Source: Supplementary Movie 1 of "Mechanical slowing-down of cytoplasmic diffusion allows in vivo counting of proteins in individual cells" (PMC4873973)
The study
The authors build a silicone (PDMS) microfluidic chip for automated microscopy of live bacteria, mainly Escherichia coli, grown in ordinary liquid culture until imaging. A flexible membrane above the flow channel can be pushed down towards the glass coverslip by air pressure in a control channel.

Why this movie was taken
It demonstrates the basic operation of the chip. The view is the region under the membrane, where flow and control channels cross. Two pressures, one driving the cell suspension and one on the membrane, are switched on or off to give three valve settings: both on, membrane only, flow only. The settings are cycled repeatedly. Single greyscale fluorescence panel; bright rods are cells. The strain and fluorescent protein are not stated for this movie (E. coli is inferred from the text). The excitation light stays on throughout. Effective magnification 250×; no scale bar or clock is visible in the frames supplied; playback is slowed by an unstated factor.

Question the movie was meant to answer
How do the cells in the field of view behave as the valve settings change?

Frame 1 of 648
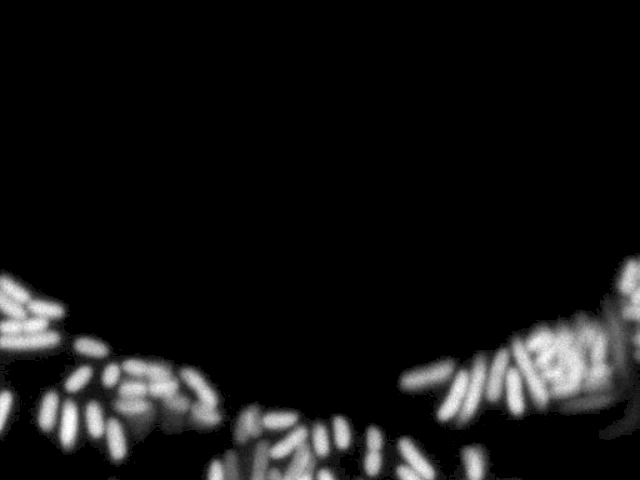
E. coli (species inferred from the text) is a stiff-walled rod, roughly a micrometre wide, that grows by elongating and divides at mid-cell. In liquid culture these cells are suspended singly or as newly divided pairs, and at this scale flow moves them far faster than growth changes them. The chip drives the suspension beneath a flexible membrane. When pressed towards the glass, the membrane should narrow the gap to about a cell's width and hold rods flat, and if it touches the glass, it leaves no room for them. The experiment asks how driving pressure and membrane pressure together decide whether cells pass, stop or are cleared.

The cells now look held or nearly still, since their outlines are sharp rather than streaked. They lie in a curved band around a large cell-free area, probably where the membrane meets the glass. Many rods along the band lie flat in one layer, while others overlap in a dense pile with dim, defocused neighbours, suggesting a deeper gap there. This favours a pressed membrane, but one frame cannot tell whether the flow pressure is also on. Fluorescence fills each rod fairly evenly, as a cytoplasmic protein would. Cell lengths vary, and one short end-to-end pair appears to be dividing or just divided, as expected of an unsynchronised culture.

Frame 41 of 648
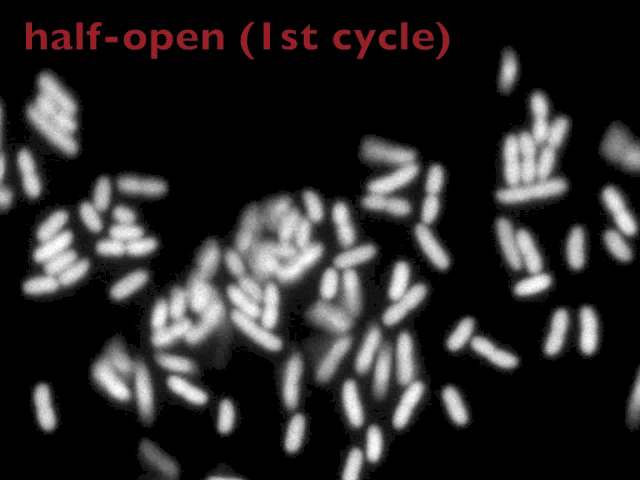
The suspension is pushing *E. coli* into the narrow gap, where they catch and accumulate. The label now names this setting "half-open", probably with both pressures on: flow carries cells in while the lowered membrane slows or traps them. Their leading edge climbs steadily into the cell-free area, keeping its curve at first and then breaking into clusters, and many more rods are in view. Motion is stop-and-go: blurred groups come and go between sharp, nearly still cells, and one pair behind the front barely moves late in the interval while neighbours shift and turn. Rods jam side by side, and some overlap in a pile, so the gap exceeds one cell's thickness there.

The empty area is therefore not a fixed membrane–glass contact, as I suggested earlier; probably its gap was too thin for cells but is widening as fluid pressure lifts the membrane. Division cannot explain this rise: cells arrive from outside, and a constricted pair travels as one unit without visible elongation or separation.

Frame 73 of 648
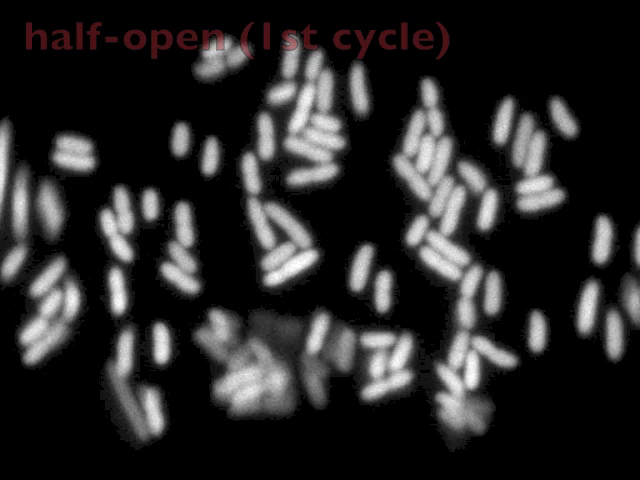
Cells now pass through the narrow gap in steps: they enter in loose clumps, lodge, and are later pushed on. There is no longer a single advancing front, and crowding seems roughly level, so arrivals and departures are probably near balance. One group beyond the old front creeps downstream and then leaves, while the central pile is carried forward and replaced from behind. Other rods stay wedged: one slanted cell hardly moves all interval, and a triangle of rods holds late on.

Many held rods point along the flow, often with crosswise rods against their upstream ends. Stuck cells therefore probably act as obstacles that catch later arrivals broadside. Several overlapping, hazy clumps sort into flat, sharply outlined rods, which suggests that the membrane confines them towards one layer while flow pressure lets them slide. Fresh hazy clumps keep entering, so the deeper overlap noted earlier is often transient. These rearrangements reflect transport and friction, with no visible growth or division.

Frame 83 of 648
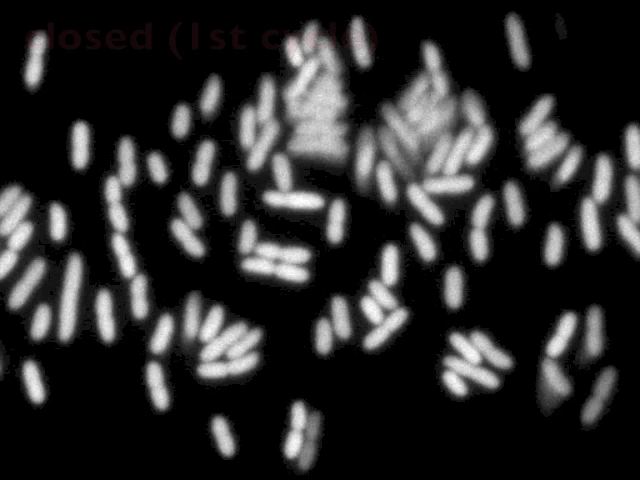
The cells are still being driven through the gap as the valve setting changes, so they do not yet show a fully stopped state. A dense, hazy batch strikes the upstream side of the triangle of rods noted earlier. The triangle breaks apart, and blurred cells next appear farther downstream, piled against both older jams. The triangle was therefore a temporary lodgement, which the push of arriving cells and fluid probably broke.

Behind this surge, several isolated rods and flat clusters keep their arrangement and only creep downstream, while a few new cells enter at the upstream edge. The "closed" label is just fading in. If it means membrane pressure without flow, the drive should be falling while the membrane presses the remaining rods flat; the sharper outlines fit that, but the downstream pile is still blurred by motion, overlap or both. Two constricted rods lying side by side across the flow stay intact, so their halves probably remain joined.

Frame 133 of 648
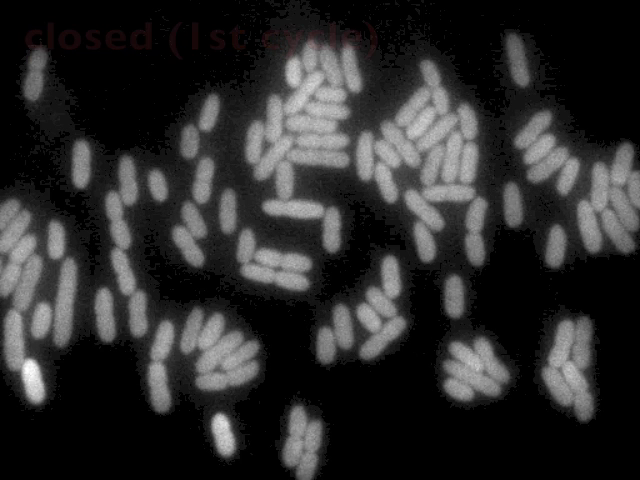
The *E. coli* are now immobilised and pressed flat: with the drive probably off, the membrane holds them in one layer. The hazy downstream piles quickly resolve into individually visible rods, and nearly every cell then keeps its place and angle for most of the interval. As the cells stop they become about a quarter wider and slightly longer. Their outlines are soft at first, but the extra width remains after they sharpen, so defocus alone cannot explain it. The membrane is probably squeezing the rods so that they bulge sideways; in another membrane device *E. coli* also spread immediately under pressure and, after brief compression, sprang back at once (PMC4471898). Constrictions do not deepen, so division is not evident.

As the "closed" label fades, the hold loosens. Downstream cells slip back upstream by most of a cell's width, edge groups pack slightly inward, and rods farthest upstream hardly move. Membrane release probably draws fluid into the widening gap.

In the last image two upstream rods stand out while the others look dimmer over a raised background. They hold exactly the places of two earlier rods while neighbours slip, so they are probably the same cells, not replacements. The others probably lifted away partway through that exposure and contributed less light; bleaching should have dimmed all cells together.

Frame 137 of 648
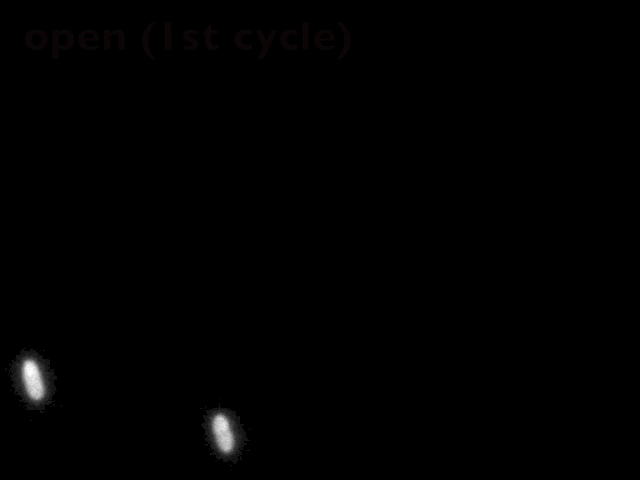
The *E. coli* are flushed from the field as the "open" setting begins, probably with the membrane raised and only the flow pressure on. Every rod but two is gone between one camera exposure and the next, which is the shortest step this movie can show. Lysis would not plausibly remove so many cells together; fluid sweeping through the reopened channel would. The lost cells leave no streaks, so the sweep was faster than the exposures resolve, or part was cut. New cells crossing the deeper channel may be too fast and too far out of focus to register.

Two upstream rods keep their position and angle, so they probably stick to the glass strongly enough to resist the flow; what anchors them is not shown. Both are now narrower and shorter than when pressed, as expected if their flattened envelopes spring back once the membrane lifts, although a focus change may add to this. They were already the brightest cells in the preceding exposure, which probably caught the start of the flush: cells that left during it gave less light than the two that stayed.

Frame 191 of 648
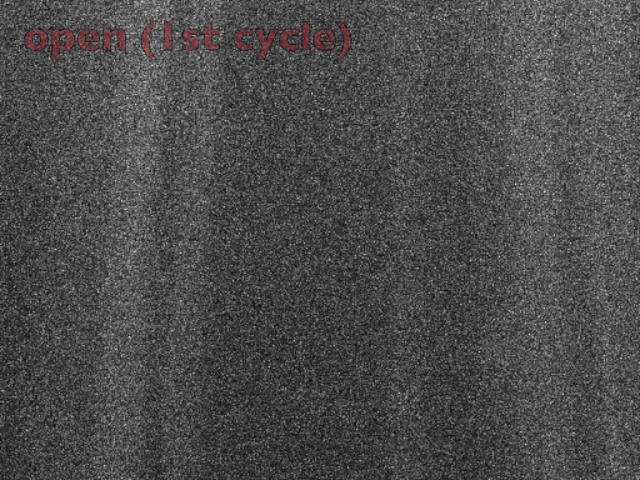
The open channel keeps new *E. coli* from settling, and its flow finally clears the last two holdouts, one after the other. For most of the interval both rods keep nearly their position and angle, so their attachment outlasts the first sweep. Their outlines gradually narrow by about a fifth, with much less change in length. This is probably mostly improving focus, though slow shape recovery or a change in tilt could contribute; neither rod divides.

The rod farther upstream creeps slightly, then is gone while the other remains, barely shifted downstream. The second leaves soon afterwards. Separate departures suggest that each cell's own weak anchorage gave way under sustained drag, rather than one event that stripped the surface, although neither detachment is caught in progress.

Only noise and faint, broad bands along the flow axis are left. The bands are probably suspended cells crossing the deeper channel, out of focus and smeared during each exposure. Their slight slant argues against fixed camera striping, but one frame cannot prove motion. With no bright rods left, display rescaling probably reveals this weak signal, so the earlier blackness need not mean an empty stream.

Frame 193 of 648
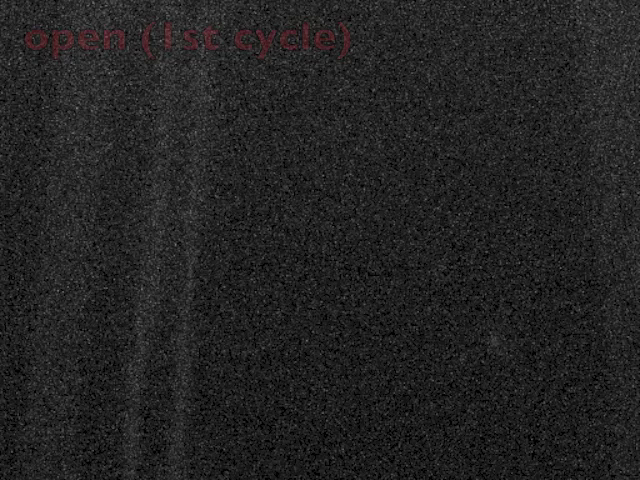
The *E. coli* are still streaming through the open channel without settling, and this interval strengthens the idea that the faint bands are cells in transit. Within two frames the band pattern is replaced: the broad bands on one flank fade, and two narrower, nearly parallel streaks appear on the other. Fixed camera striping or uneven illumination would not rearrange this way. Because each streak spans the whole view, a cell probably crosses the entire field within one exposure, so its light is spread too thinly to show a rod.

The two streaks are narrowest upstream and broaden downstream, probably because those cells pass nearer the focal plane and then move away from it. Broader bands would be cells deeper in the channel, or several overlapping paths. The overall dimming includes the noise, so display scaling explains it better than loss of fluorescence. One faint, compact spot might be a cell held near the glass, but it is too weak to identify.

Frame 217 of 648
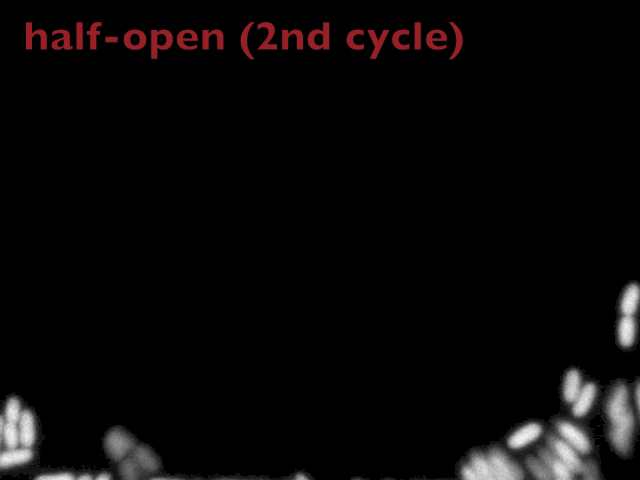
The *E. coli* begin a second filling of the narrowed gap, now that the membrane is probably lowered again with the flow still on. The closing shows only through the cells: the fast, narrow streaks stop, the view goes dark, and the next cells are slow enough to be seen as rods. An elongated, dim cell first enters near one flank; then a short rod and, farther downstream, a constricted pair appear there, with a sparse set along the upstream edge. The short rod soon holds still and the pair settles after a slight shift, so both are probably wedged between membrane and glass. The faint spot seen earlier matches neither.

Followers then arrive in hazy clumps, slowly at first and faster late on. One rod lodges against the short rod, and another lies crosswise behind three aligned rods, supporting the idea that held cells catch later ones. Both flanks fill ahead of the middle, recreating the first cycle's curved front. The gap is therefore probably thinnest centrally, and membrane shape, rather than a few chance sticky cells, sets where cells stop. The pair stays joined throughout; transport, not growth, supplies the increase.

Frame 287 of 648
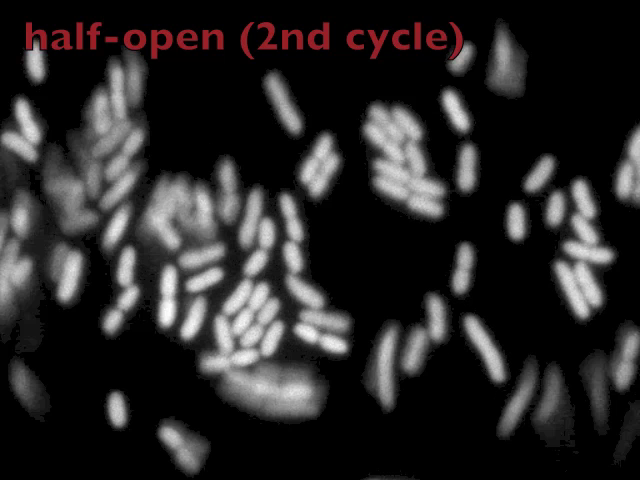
The *E. coli* spread through the gap as they did in the first cycle, first as a curved, crowded front and then as loose rafts and single rods. The front advances and thickens, piling up most on one flank. It then breaks open, and the hazy pile flattens into a sharp, single-layer raft that moves on out of view. Probably rising fluid pressure lifts the membrane enough for cells to slide. My earlier idea that membrane shape sets where cells stop needs softening: it probably sets only a temporary front, since the middle fills too.

Grip differs between cells. One side-by-side raft rides steadily downstream, staying together while it tilts. Behind it, a long rod that is probably the same cell throughout holds its place late on, swinging towards the flow as its neighbours leave. Its length may give more contact with the membrane and glass. A fresh clump lodges broadside against a nearly stationary cluster, again consistent with held cells catching later arrivals.

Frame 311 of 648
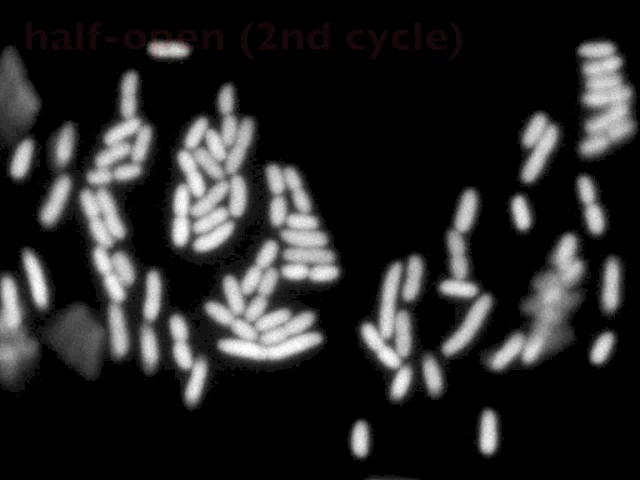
The cells still advance in stops and starts, but the central raft now holds as a lasting jam. A blurred mass at its upstream edge quickly resolves into two long rods lying end to end, broadside to the flow, and stacked crosswise rods behind the aligned ones pack tighter. These barricades then shift little, while looser cells beside them rearrange.

The movement is uneven: after a near-still spell, hazy batches push in on both flanks. The crosswise stack on one flank is driven downstream, blurs, then settles into a sharp column. The earlier side-by-side raft keeps sliding and is lost from view, so grouping alone does not secure cells. A lone short rod hardly moves throughout, weakening my idea that length gives grip; local gap height or adhesion probably matters more.

As the half-open label fades, most rods look flat and sharp, but hazy clumps remain, so full immobilisation is not yet shown.

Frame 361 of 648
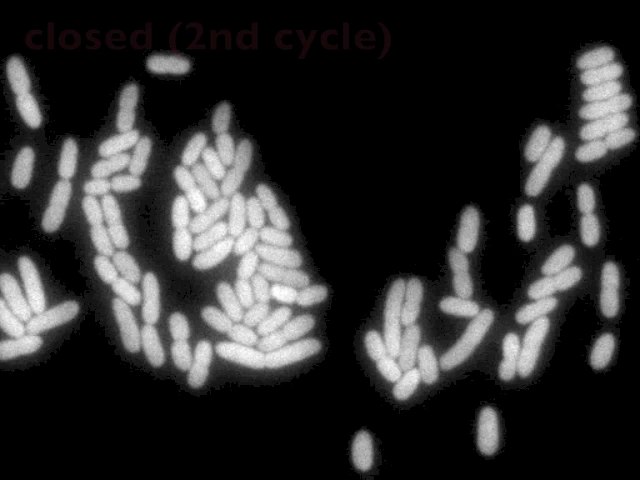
The *E. coli* again become an immobilised, nearly single-layered sample, as expected if the drive stops while the membrane stays pressed. Hazy clumps quickly give way to flat, separate rods on both flanks. The central rafts then creep sideways until they touch, slowing as they do so. Trapped fluid is probably draining from the thinning gap, drawing cells together until contact and friction hold them.

As in the first closed phase, rods become about a fifth to a quarter wider and somewhat longer as soon as they are pressed, and keep that width while their outlines sharpen again. This repeat makes real flattening the best explanation; focus could add to it but does not account for it alone. Constricted pairs stay joined, with no clear growth or division. One rod stays brighter than its end-to-end neighbour, possibly because it holds more fluorescent protein.

As the label fades, downstream cells slip back upstream by more than half a cell's width and pack against the jam, while the cells farthest upstream hardly move. This repeats the first cycle's loosening and supports membrane release as its cause. The slipping cells have not yet visibly narrowed, so they may still be partly pressed, and they are not yet flushed.

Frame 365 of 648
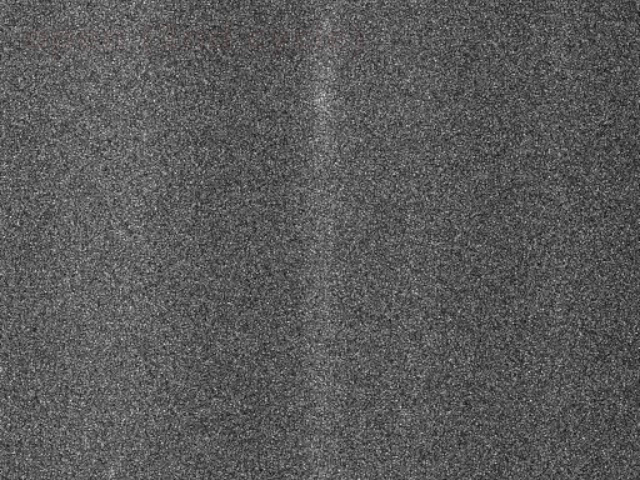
The *E. coli* are swept out again as the "open" setting begins, probably because the membrane lifts and the driven suspension floods the deeper channel. All the packed cells disappear between one camera exposure and the next, straight after their upstream slip. As before, that is too sudden and uniform for lysis or bleaching, though a cut in the movie could hide the departure itself.

This time no rods stay behind. The jam I called lasting, including its broadside barricade, clears with the isolated rods, so confinement and contact probably held it rather than strong adhesion to the glass or between cells. The two first-cycle holdouts therefore look like occasional sticking.

A faint streak now runs the full length of the view along the flow, in a lane that only grazes the edge of the former jam, so it is probably not a leftover rod. More likely it is one or more suspended cells smeared during the exposure, brighter downstream where they may pass nearer focus. Display rescaling probably makes this weak signal and the noise visible.

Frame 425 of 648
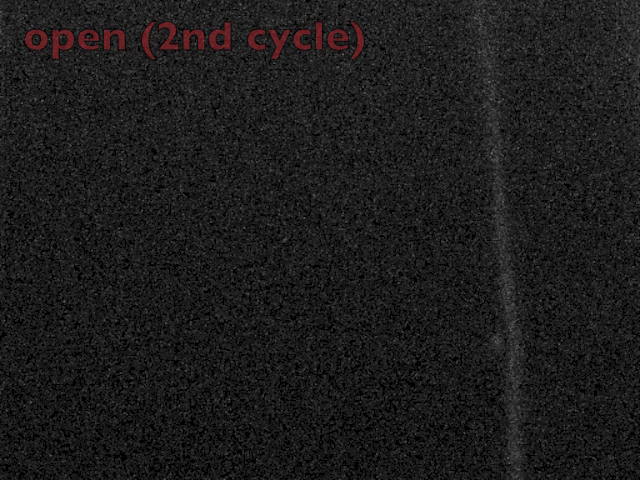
The *E. coli* keep streaming through the open channel without settling. No rod is seen lodging at any point in this interval, so the second flush leaves no holdouts like the first cycle's pair.

For most of the interval the traffic is only an even or broadly banded haze, as expected of fast cells deep in the channel and far from focus. Near the end, as the "open" label fades, it changes: broad bands give way to clearer ones, and two exposures contain compact hazy patches, one at the end of a streak, where cells were probably caught partway across. Finally one narrow, full-length streak stands out, probably from one cell, or a few in file, passing closer to focus. This ordered change suggests that the channel may already be narrowing and slowing the cells, although single cells simply passing near the glass could look similar. The streak bends slightly as it runs downstream, so flow lines under the membrane may not be quite parallel.

A faint, compact spot beside the bend lies where a similar spot appeared at the end of the first open phase. It has outlasted a filling and a flush, so it is probably a speck fixed to the chip or optics rather than a cell.

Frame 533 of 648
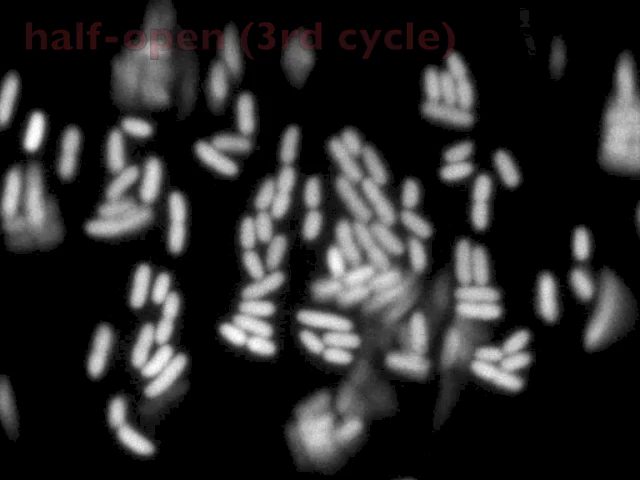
The *E. coli* fill the narrowed gap a third time, again in a curved front whose flanks lead the middle. As in the second cycle, the closing shows only as streaks that vanish, a dark view, and then slow, visible cells at the upstream edge. Three repeats with different cells support a reproducible membrane shape, probably thinnest centrally, as what sets this temporary front. The front climbs steadily, then breaks into separate rafts and single rods late on, probably as fluid pressure lifts the membrane enough for cells to slide.

Small clusters keep their order while moving. A stack backed by one long crosswise rod shifts downstream, and late on an unusually bright rod and the single rod beside it move ahead of it at a similar pace. A similarly bright rod was seen farther upstream before a hazy batch crossed this flank. If it is the same cell, it overtook the stack, perhaps through lower friction or a deeper local gap, but it cannot be followed through the batch.

As the label fades, hazy clumps still arrive upstream and tapered, blurred groups lie farthest downstream, probably moving or less tightly confined. The cells are therefore not yet immobilised, and transport, not division, explains their increase.

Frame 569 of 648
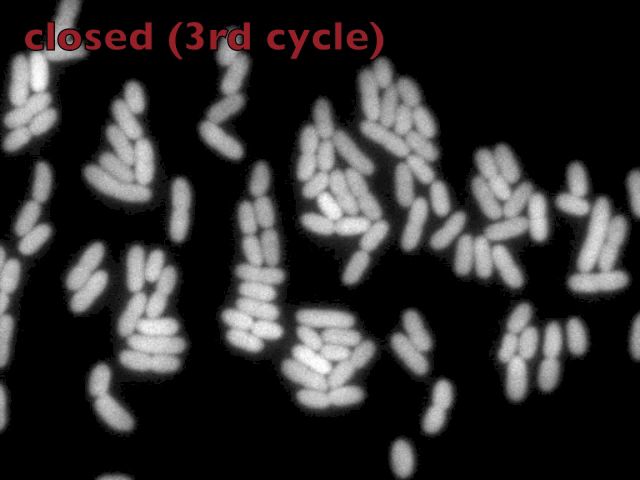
The *E. coli* are immobilised for a third time as flow-driven jams become one flat, static layer, probably because the drive stops while the membrane stays pressed. Early on, cells are still arriving: a hazy upstream clump packs as separate rods behind the nearly stationary central crosswise stack. The isolated bright rod noted before probably joins a cluster on the same flank, with slanted and crosswise cells behind it, so a freely sliding cell can still be caught.

The final settling is abrupt. One flank's hazy group shifts downstream into the raft ahead and flattens; every cell then keeps its place and angle. That favours a quick loss of drive over gradual jamming.

Rods that could be followed become about a fifth wider but only a few per cent longer than under half-open flow, and stay so as their outlines sharpen. This third repeat supports flattening by the membrane rather than blur. Constricted pairs stay joined, with no visible growth. The upstream slip that ended earlier closed phases has not begun, consistent with a membrane still pressed.

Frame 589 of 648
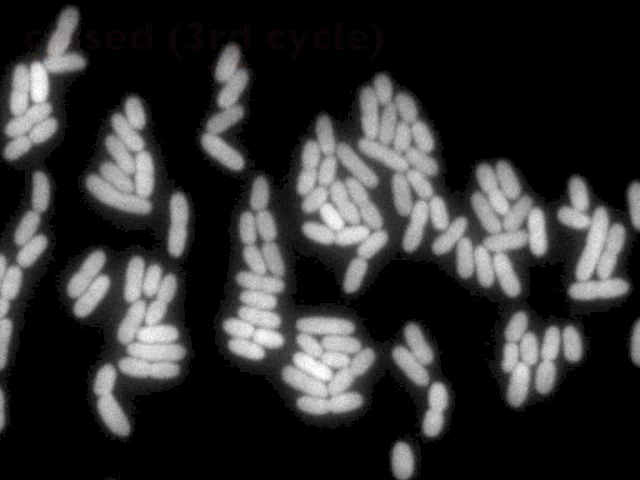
The membrane's hold on the *E. coli* now loosens for the third time, just before the expected flush. The cells first stay locked, each keeping its place and angle. Between one camera exposure and the next they then slip upstream together, downstream cells by more than half a cell's width and those at the upstream edge hardly at all. A pair of rods at the downstream edge slides back more fully into view, and the clusters crowd together with their neighbour order largely intact. Driven flow would push them the other way, so membrane release is probably drawing fluid back into the widening gap.

As they slip, several rods become nearly a tenth narrower and very slightly shorter, giving back part of the width gained when they were pressed. This partial reversal strengthens the case that the membrane flattened the cells and that their envelopes spring back elastically, as *E. coli* does after brief compression in another device (PMC4471898). Focus may contribute, and may also explain the stronger haze around the clusters. Constricted pairs remain joined, with no visible growth or separation.

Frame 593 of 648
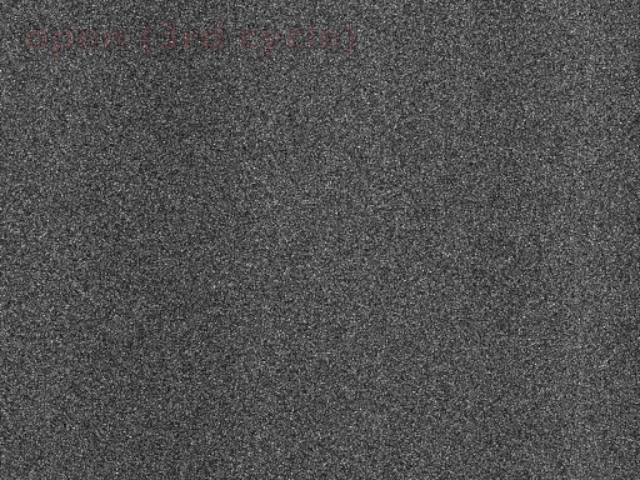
The *E. coli* are flushed for the third time, probably because the membrane has lifted and the driven suspension now sweeps through a much deeper channel. All of the cells vanish between one camera exposure and the next, straight after the upstream slip and too fast for the departure to be followed. The slip and the flush therefore probably belong to one continuous opening: the loosening membrane first draws cells back, then the drive carries them away.

No rod stays behind. Crosswise stacks, joined pairs and lone rods clear alike, as in the second cycle, so neither packing nor contact with the glass holds cells once confinement ends. Only the first cycle left holdouts, which supports rare, weak sticking and means each filling starts with almost entirely new cells.

Very faint, broad bands along the flow axis could be out-of-focus cells in transit, but they are barely above the noise, and display rescaling probably makes them visible.

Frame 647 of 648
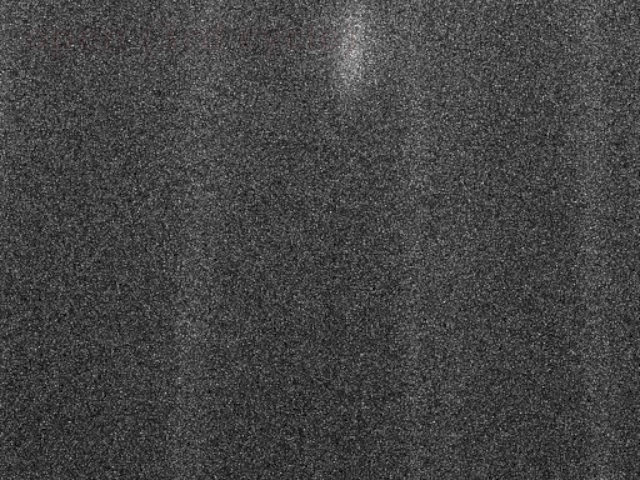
The *E. coli* keep streaming through the open channel, and none is seen lodging before the movie ends. Broad hazes along the flow shift lanes from one exposure to another, as expected if different out-of-focus cells or groups pass deep in the channel. Only at the end, as the label fades, do clearer tracks appear. A bright, elongated patch lies at the upstream edge in one exposure. In the last, three narrower streaks span the view and a short, bright streak touches the downstream edge in a different lane.

The short tracks are probably cells that crossed only part of the view during an exposure, one entering and one leaving. Their brightness suggests that they were also slower or closer to focus. Similar tracks ended the second open phase, so the membrane may again be starting to lower, although cells passing near the glass could look the same. A defocused cell lodged there is possible, but the elongation along the flow favours movement.

The background rises and falls with the noise, so display scaling, not bleaching, explains it. Three flushes support reversible trapping; whether the cells remain viable is not shown.

